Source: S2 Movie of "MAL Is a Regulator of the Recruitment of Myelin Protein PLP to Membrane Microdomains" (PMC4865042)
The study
The authors express MAL, a known regulator of polarized trafficking in epithelial cells, in oligodendrocyte-lineage cells and in polarized human liver HepG2 cells, and test whether it affects the transport and membrane distribution of PLP. HepG2 cells lack their own MAL. Their apical surface is the bile canalicular (BC) membrane; the rest is basolateral.

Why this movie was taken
It shows live HepG2 cells stably expressing PLP-eGFP and transduced with mCherry-MAL; a companion movie shows cells without MAL. The grey signal is PLP-eGFP; mCherry-MAL is not shown. Cells were imaged 2 days after plating on a Nipkow confocal microscope at 37°C, 5% CO2, with cycloheximide (blocks new protein synthesis), one image per minute. This excerpt has 11 frames (stated as 11 min). Coloured dots and lines are manual tracks of 3 vesicles, each followed for 6 min. There is a single panel, with no clock, scale bar or structure labels; the BC is not marked.

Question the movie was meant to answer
In which direction, relative to the BC, do PLP-eGFP-containing vesicles move in cells expressing MAL?

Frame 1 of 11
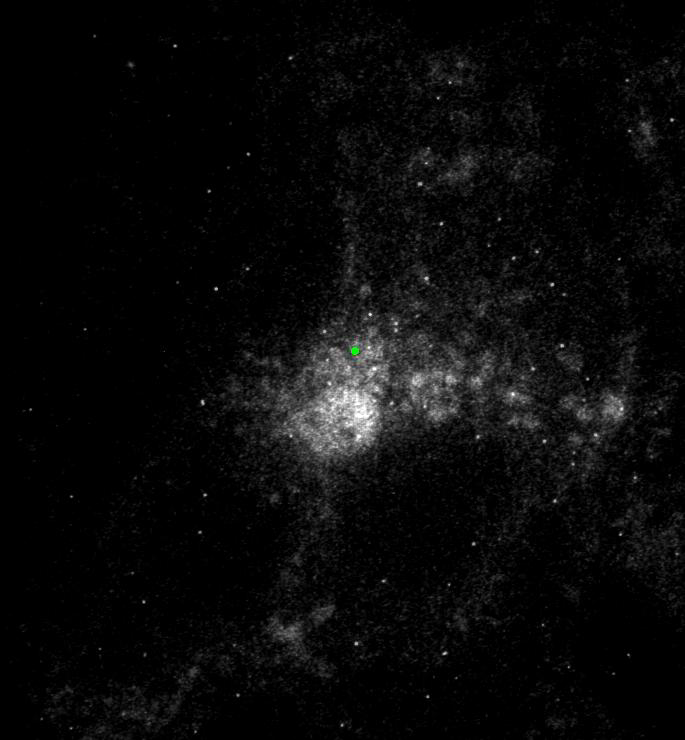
HepG2 cells are polarized hepatocyte-like cells: neighbours share a bile canaliculus (BC), a sealed apical lumen, while the rest of their surface is basolateral. PLP, a four-span membrane protein, leaves the Golgi in vesicles and can later be endocytosed and carried across the cell or recycled. Motors on microtubules usually drive the long-range steps. MAL, a raft-associated membrane protein, supports apical delivery in other epithelia, and HepG2 cells lack their own. Here it has been added back, so the experiment asks whether PLP vesicles head toward or away from the BC. With cycloheximide blocking synthesis, any movement should redistribute PLP-eGFP that already exists.

PLP-eGFP is now concentrated in one compact domain, with weaker, patchy signal in neighbouring cytoplasm that probably reflects endosomes or other vesicle clusters. Faint strands run from the bright domain in two opposite directions, possibly a cell–cell border; that would fit a BC between adjoining cells, but without an apical marker a dense juxtanuclear Golgi or endosome pool remains possible. The first tracked vesicle starts just outside this domain, within its surrounding haze. Its direction cannot be read from one frame, and the sharp specks, also present in the dark surroundings, are probably detector noise, not vesicles.

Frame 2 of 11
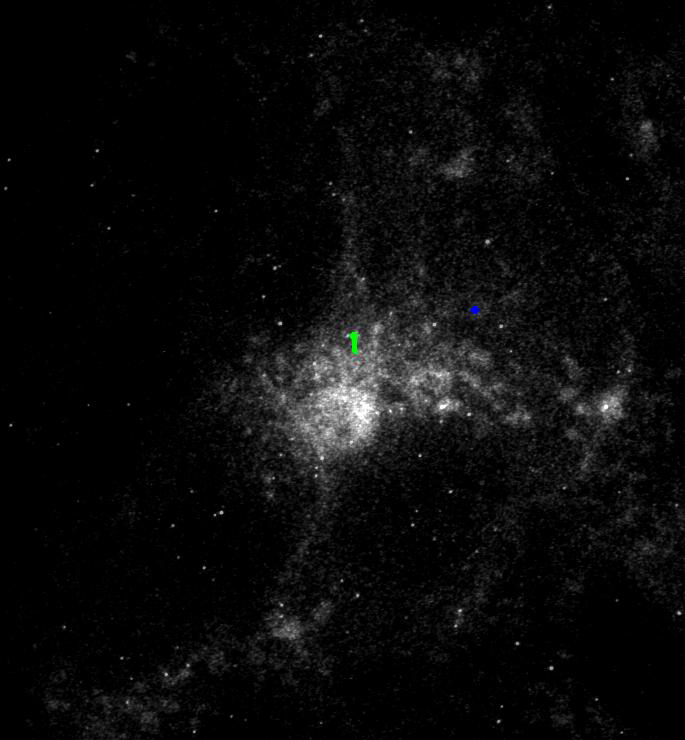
The first tracked PLP vesicle has taken a short step away from the bright PLP-rich domain. Its track now extends outward from its starting point by roughly a sixth of the domain's width, still inside the surrounding haze; the domain itself has crept slightly the same way, so the vesicle's own gain is nearer an eighth. If the domain is the BC, this step is away from the apical surface; if it is a Golgi or endosome pool, the vesicle is simply leaving that store. One step is too little to separate directed transport from local wandering. Microtubule motors can cover micrometres in seconds, so such a small net shift in a minute probably means pausing, reversals or tethering.

The second tracked vesicle begins in dimmer cytoplasm, well outside the domain, and has no direction yet. The neighbouring PLP patches have changed outline and brightness, consistent with endosomes moving or shifting in focus, but individual carriers cannot be matched across a one-minute gap. Apart from that slight creep, the domain and its two strands keep their arrangement, as expected of a stable membrane region, though a Golgi would hold still too.

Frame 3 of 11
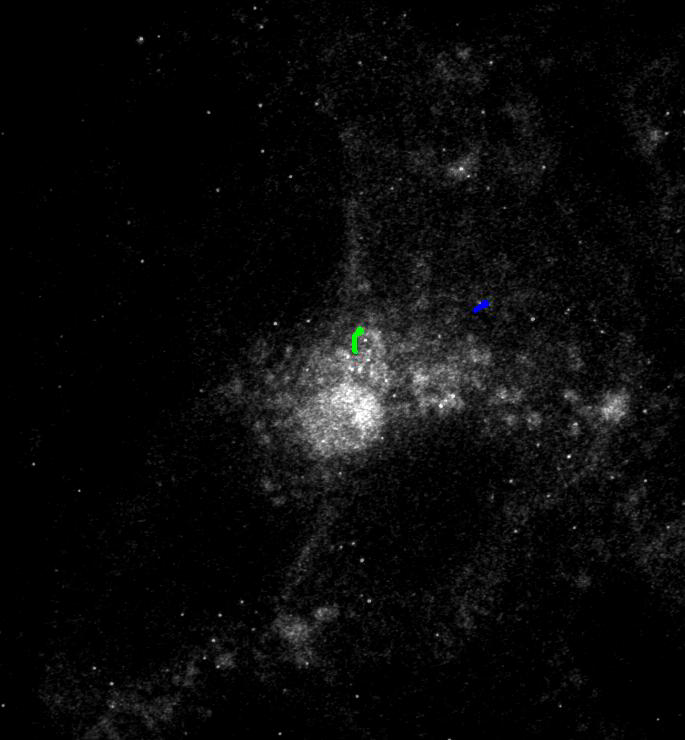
Both tracked PLP vesicles are now farther from the PLP-rich domain. The domain, its strands and distant PLP patches have all shifted sideways together by about a twentieth of the domain's width, and this drift accounts for most of the first vesicle's apparent bend; its own step is nearly straight outward, by a little under a tenth of a domain width, shorter than its last. The second takes its first step, also outward and of similar size once the drift is removed. If the domain is the BC, both are moving toward the basolateral side. Two short tracks cannot show a general bias, and the first one's smaller step fits a carrier that pauses between runs, though tethered wandering is still possible.

The domain keeps the same compact outline, so nothing here separates a BC from a Golgi. Several PLP puncta now stand out between the domain and the first vesicle. They are clustered there, so some may be carriers or endosomes rather than noise, but one frame cannot show whether they are real, leaving or arriving.

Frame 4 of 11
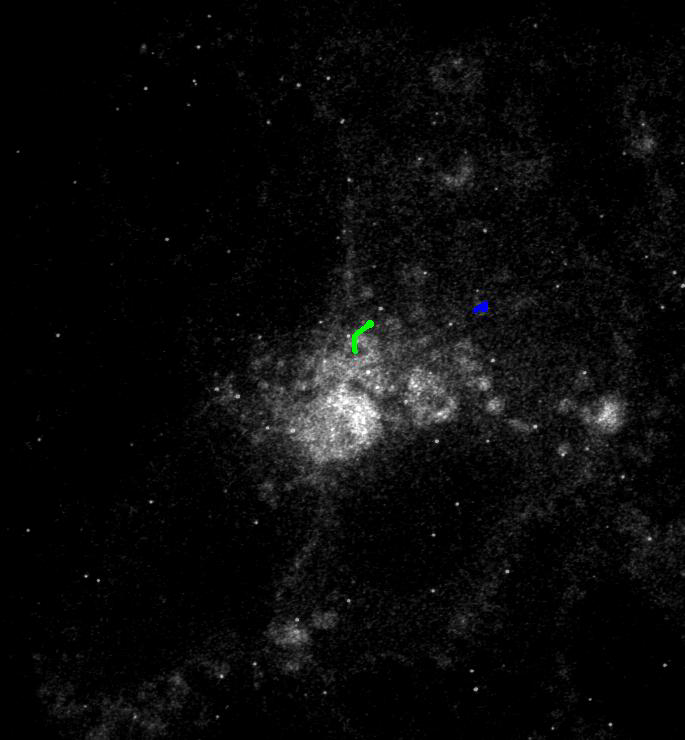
The first tracked PLP vesicle makes its largest outward step so far. The domain and distant PLP patches have drifted back together by about a tenth of a domain width; with that removed, the vesicle moves obliquely outward and gains nearly a fifth of the domain's width. Three successive outward steps, none of them produced by drift, make a directed, probably microtubule-based run with pauses more likely than tethered wandering. The second vesicle appears to turn and slip slightly back, but the sample moved that way too; measured against the domain it gains a very small distance, close to tracking error. Only the first therefore clearly strengthens the case for movement away from the domain, and "basolateral" still depends on that domain being the BC.

PLP in the patch beside the domain outlines a beaded ring with a dimmer centre, and fainter rings or crescents appear in more distant cytoplasm. PLP probably lies in the limiting membrane of large endosomes or vacuoles, or in endosomes packed around an unlabelled organelle; the largest ring could also be a small lumen. Since several rings sharpen together, a focus change may have revealed them rather than new compartments forming. The cluster of sharp puncta near the first vesicle has mostly gone, weakening my earlier reading of them as carriers.

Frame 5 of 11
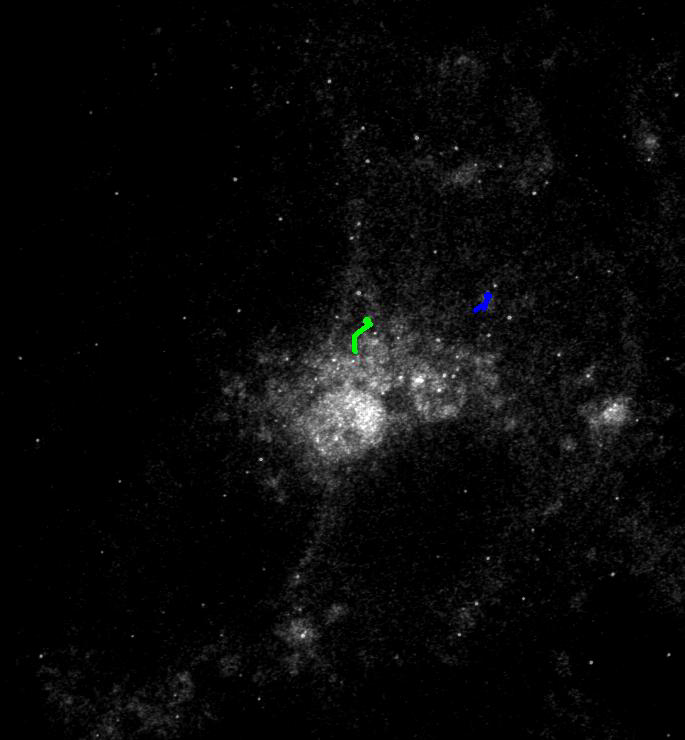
The first tracked PLP vesicle has paused after its outward run. Its track ends in a small hook, a sideways shift that brings it no farther from the PLP-rich domain. The second vesicle takes a short step, mostly oblique to the domain. The domain and several other PLP-rich compartments have also shifted slightly together, so cell or stage drift could account for a good part of steps this small; measured against the domain, the second vesicle gains very little distance. Neither returns to the domain, but this minute adds almost nothing to the case for outward transport. Alternating runs and pauses are typical of motor-driven carriers, probably detaching or tethering between runs, though local wandering fits equally well here.

The large ring-like PLP compartment beside the domain persists, favouring a lasting vacuole or small lumen over a chance cluster. Smaller nearby patches have dimmed, perhaps by moving out of focus.

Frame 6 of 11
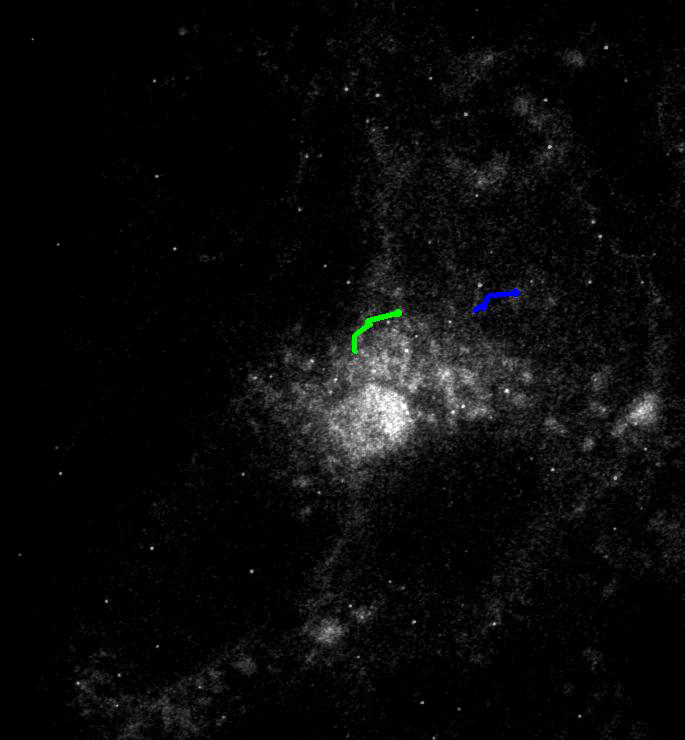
Measured against the PLP-rich domain, the tracked PLP vesicles barely travel this minute, although both tracks lengthen sharply. The domain, its strands and PLP patches in distant cytoplasm all shift the same way by about a third of the domain's width, so the sample has drifted and carried the vesicles along. With that subtracted, the first vesicle gains a little under a tenth of a domain width outward, and the second hardly changes its distance. Both probably remain paused or tethered, with at most a slow outward creep. The apparent joint run sideways is therefore not evidence of motor transport. The first vesicle's earlier outward steps are different: they remain when the much smaller drift of those minutes is removed.

The ring-like PLP compartment beside the domain is now beaded into irregular clumps, but they still surround a clearly dim centre. Endosomes gathered around an unlabelled organelle fit this better than one smooth-walled vacuole, although a different focal slice could also break up the rim. The domain itself stays compact and rounded.

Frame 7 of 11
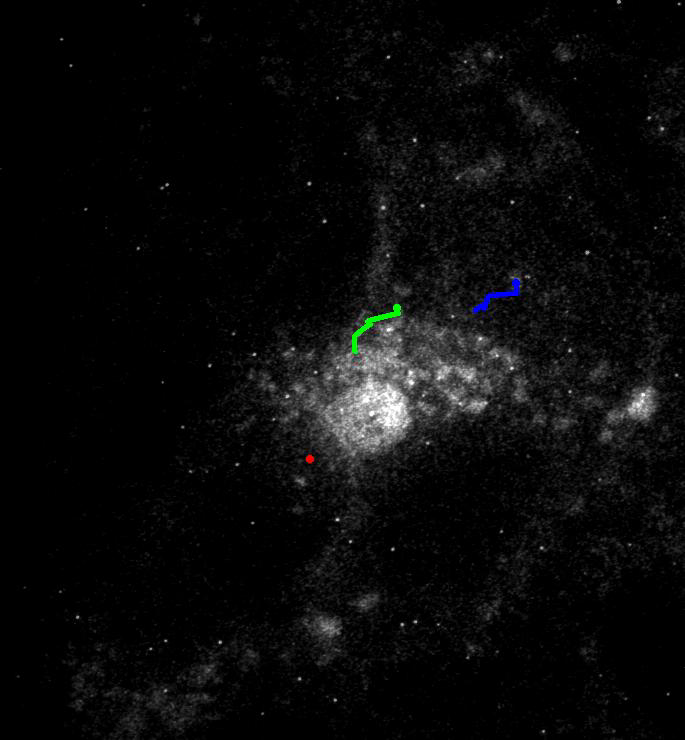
The first tracked PLP vesicle makes no progress of its own this minute. Its small step matches the shift of the PLP-rich domain and distant PLP patches, so residual drift carried it. It has probably stayed paused or tethered since its early outward steps. The second vesicle moves about twice as far as its surroundings, gaining less than a tenth of a domain width outward. That fits a brief motor-driven nudge, but local jiggling or tracking error could produce it too.

The third tracked vesicle starts just outside the domain on the opposite side from the other two. It has no direction yet, but it offers a useful test: sample drift cannot carry vesicles on opposite sides both away from the domain.

PLP beside the domain still forms clumps around a dim centre. Its persistence suggests a lasting arrangement whose rim varies with focus or rearrangement, perhaps a vacuole or endosomes surrounding an unlabelled organelle.

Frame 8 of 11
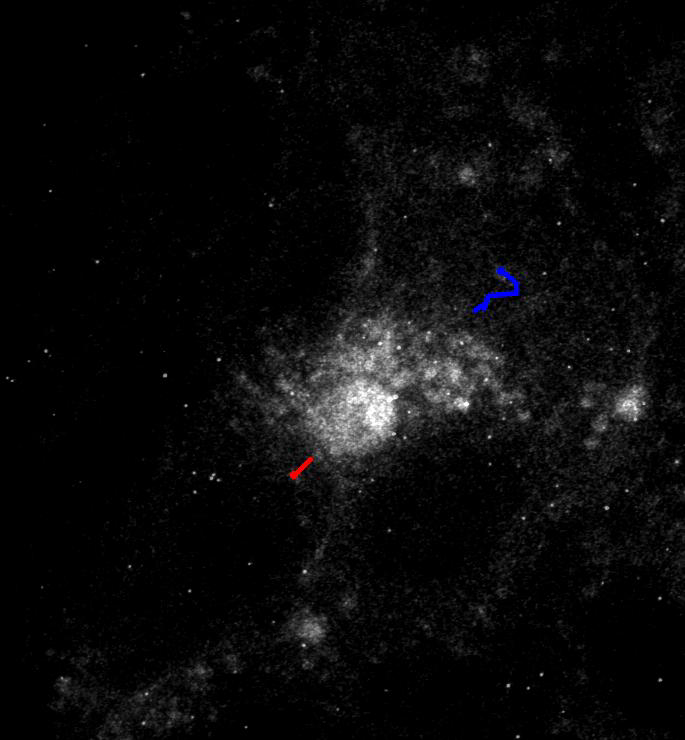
The two PLP vesicles still being tracked, on opposite sides of the PLP-rich domain, both move away from it this minute. The domain and distant PLP patches have shifted sideways together by about a seventh of a domain width, so drift accounts for most of each track's sideways part. With that removed, the second and third vesicles move in roughly opposite directions; the second gains a little under a tenth of a domain width outward and the third about a seventh. Shared drift cannot produce that, making this better evidence for outward movement than any single track so far. The steps remain small, so intermittent motor-driven runs are likely but local wandering is not excluded, and "basolateral" still depends on the domain being the BC.

The first vesicle's track is gone because its six minutes have ended; this does not show fusion or loss.

PLP beside the domain is in scattered clumps, still gathered around a dimmer centre. Clustered endosomes therefore fit at least as well as one large vacuole.

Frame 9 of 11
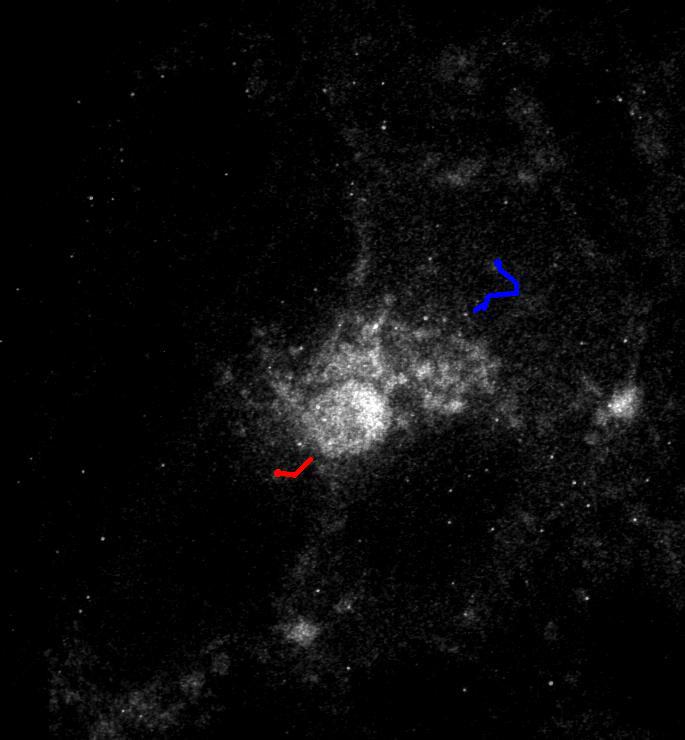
The second tracked PLP vesicle makes another small outward step, while the third now moves mostly sideways past the PLP-rich domain. The domain and distant PLP patches shift together by about a tenth of a domain width. With that removed, the second vesicle gains a little over a tenth, continuing its outward progress, whereas the third gains only about a twentieth, within tracking error; drift makes up about half of its apparent step. Neither turns back. Slow, intermittent motor-driven transport probably explains the second better than random jiggling would, but the third's evidence for outward movement has not grown.

The domain has a smooth, rounded outline, slightly crisper than in the first frames, in keeping with a BC or other large compartment, although focus still affects its edge. A short PLP-bearing strand with a bright spot now extends clearly from the haze on the side opposite the third vesicle. It could be a tubular endosome or aligned vesicles. In HepG2 cells, the compartment around the BC that carries the MAL-family protein plasmolipin also sends out transient protrusions (PMC8743267), a possible parallel, but a single frame gives this strand no direction.

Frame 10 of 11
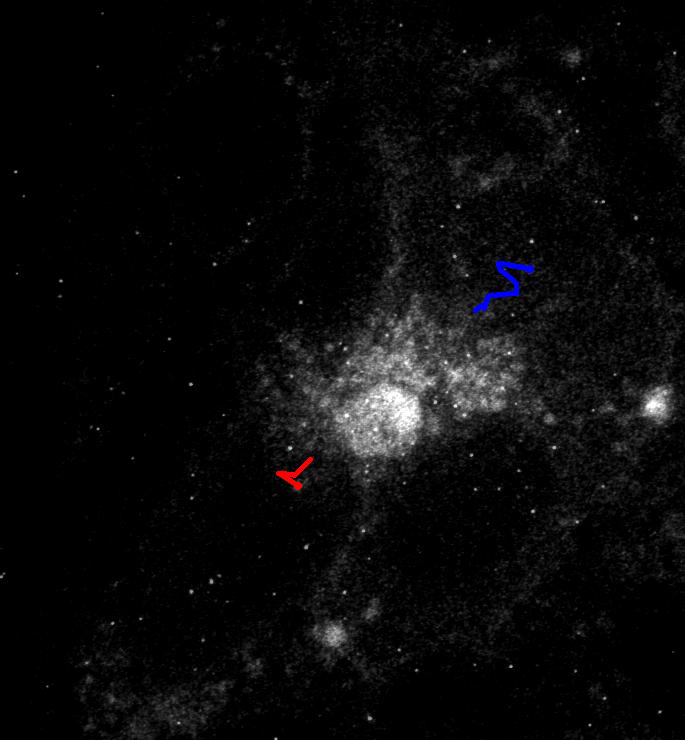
The third PLP vesicle is moving outward more clearly, while the second has stopped gaining distance from the PLP-rich domain. The domain, its strands and distant PLP patches all shift together by about two-fifths of a domain width, the largest drift so far. With that removed, the third vesicle's apparent doubling back becomes an outward step of roughly a fifth of a domain width, its largest gain yet, more oblique than its first step but still away from the domain. The second vesicle's long sideways step is almost entirely drift.

A vesicle that advances, nearly stalls, then advances again probably has motors engaging intermittently, although slow wandering and tracking error remain possible. The second has probably paused or become tethered after its gains. Neither clearly returns toward the domain, so the trend still points outward, and basolaterally if this is the BC.

The short PLP strand seen last minute is still there in the same place relative to the domain, dimmer and without its bright spot. Its persistence favours a tubule or a lasting file of vesicles over a passing alignment, though focus could explain the dimming.

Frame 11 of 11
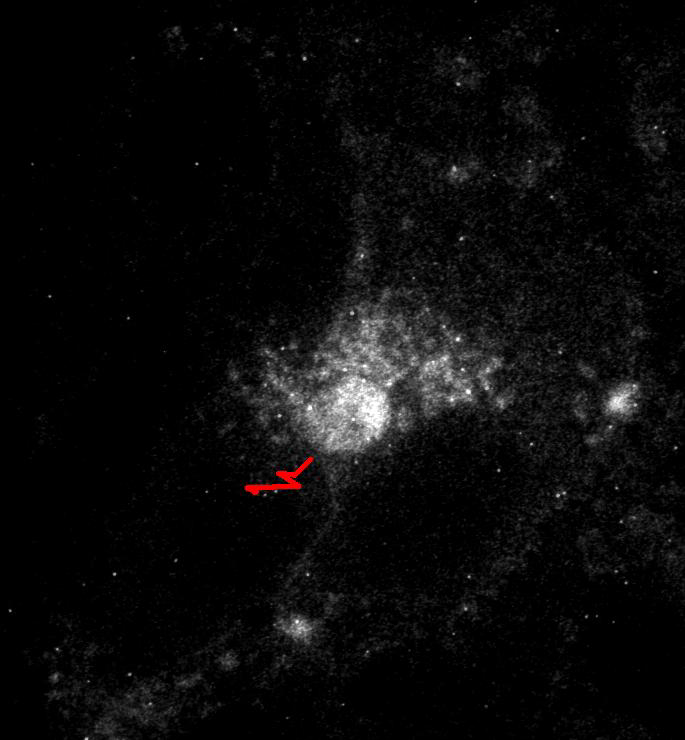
The third tracked PLP vesicle continues outward with a second large gain in a row. The domain, its strands and distant PLP compartments drift together by about two-fifths of a domain width. Once this is subtracted, the vesicle moves nearly straight away from the domain by roughly a fifth of its width, about as far as in the previous minute. Outward gains in successive intervals favour slow, intermittent microtubule-based transport over local wandering, though a hook ending the track may mean it includes more than one tracked position, leaving speed uncertain. The second vesicle's track has ended, which says nothing about its fate.

The PLP strand on the third vesicle's side still runs as a thin line into the rounded domain, as it has all along, opposite the other strand. This lasting arrangement fits a BC set in a cell–cell border and makes a Golgi less likely, but does not prove it. If so, the three vesicles' net movement is basolateral, with none clearly returning to the BC. Three selected tracks do not show what all carriers do, and attributing the direction to MAL requires the companion movie.

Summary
HepG2 cells sort membrane proteins between the bile canalicular (apical) and basolateral surfaces, using vesicles that motors usually carry along microtubules. With cycloheximide present, movement mainly reflects PLP-eGFP that had already been made. Throughout the 11 min, PLP stays concentrated in a rounded domain, probably a BC, because PLP strands resembling a cell–cell border meet it on opposite sides in every frame, and the companion movie shows a similar bright, round domain set on a clear border between two cells. Three tracked vesicles end farther from this domain than they began, each by about half a domain width once sample drift is removed. The first gains most of its distance in frames 1–4, then mostly pauses. The second, tracked over frames 2–10 (longer than the stated 6 min), gains unevenly, advances in frames 8–9, then stalls. The third starts on the opposite side at frame 7 and moves outward in frames 8, 10 and 11. Such stop-and-go progress fits intermittent motor engagement, but one image per minute cannot show individual runs. The clustered PLP compartments nearby keep rearranging, probably endosomes moving or shifting in focus, while one group stays gathered around a dim centre.

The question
All three tracked PLP vesicles move away from the PLP-rich domain; if that domain is the BC, as is likely, they move toward the basolateral side. Frames 1–4 show this for the first vesicle. Frame 8 is the best single test, because the second and third move outward on opposite sides, which shared drift cannot produce; frames 10–11 add the third's largest gains. Frames 6 and 10 show how drift distorts the raw tracks. In the companion movie, without MAL, all three tracked vesicles instead end closer to the bright domain, by roughly three-quarters to one domain width. The contrast fits MAL turning PLP traffic away from the apical surface, but it rests on three hand-picked tracks in each movie. Here the BC is unmarked, the vesicles are hard to see independently of their tracks, and mCherry-MAL is not shown. No vesicle is seen leaving the BC membrane or reaching the basolateral surface.

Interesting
1. PLP fills the domain, unevenly, instead of outlining it. A section through an open lumen should show a membrane rim, so this may be microvillar or folded membrane, a glancing section, or packed subapical vesicles. HepG2 BCs are spherical, microvilli-rich lumens in which an apical protein can look microvillar (PMC8743267). The pattern is fairly certain; its cause is not. Z-stacks with an apical marker such as MRP2 and a Golgi marker would separate these.

2. PLP compartments crowd one side of the domain; one group forms a beaded ring around a dim centre through most of the movie, and a short strand from the haze lasts from frame 9 to 11. They could be a subapical sorting station, which in HepG2 cells surrounds the BC, carries Rab11 and the MAL-family protein plasmolipin, and sends out protrusions (PMC8743267), or large endosomes. Confidence is good for clustering, moderate for the ring and strand, low for their identity. Rab11 and Rab7 markers, with photoactivated PLP, would identify them and show where their cargo goes.

3. The vesicles' net progress is far slower than typical motor runs. They may alternate runs with tethering, or only wander. Slowness is fairly certain despite the missing scale; its cause is unknown. Imaging several times per second, with and without nocodazole, would test this.

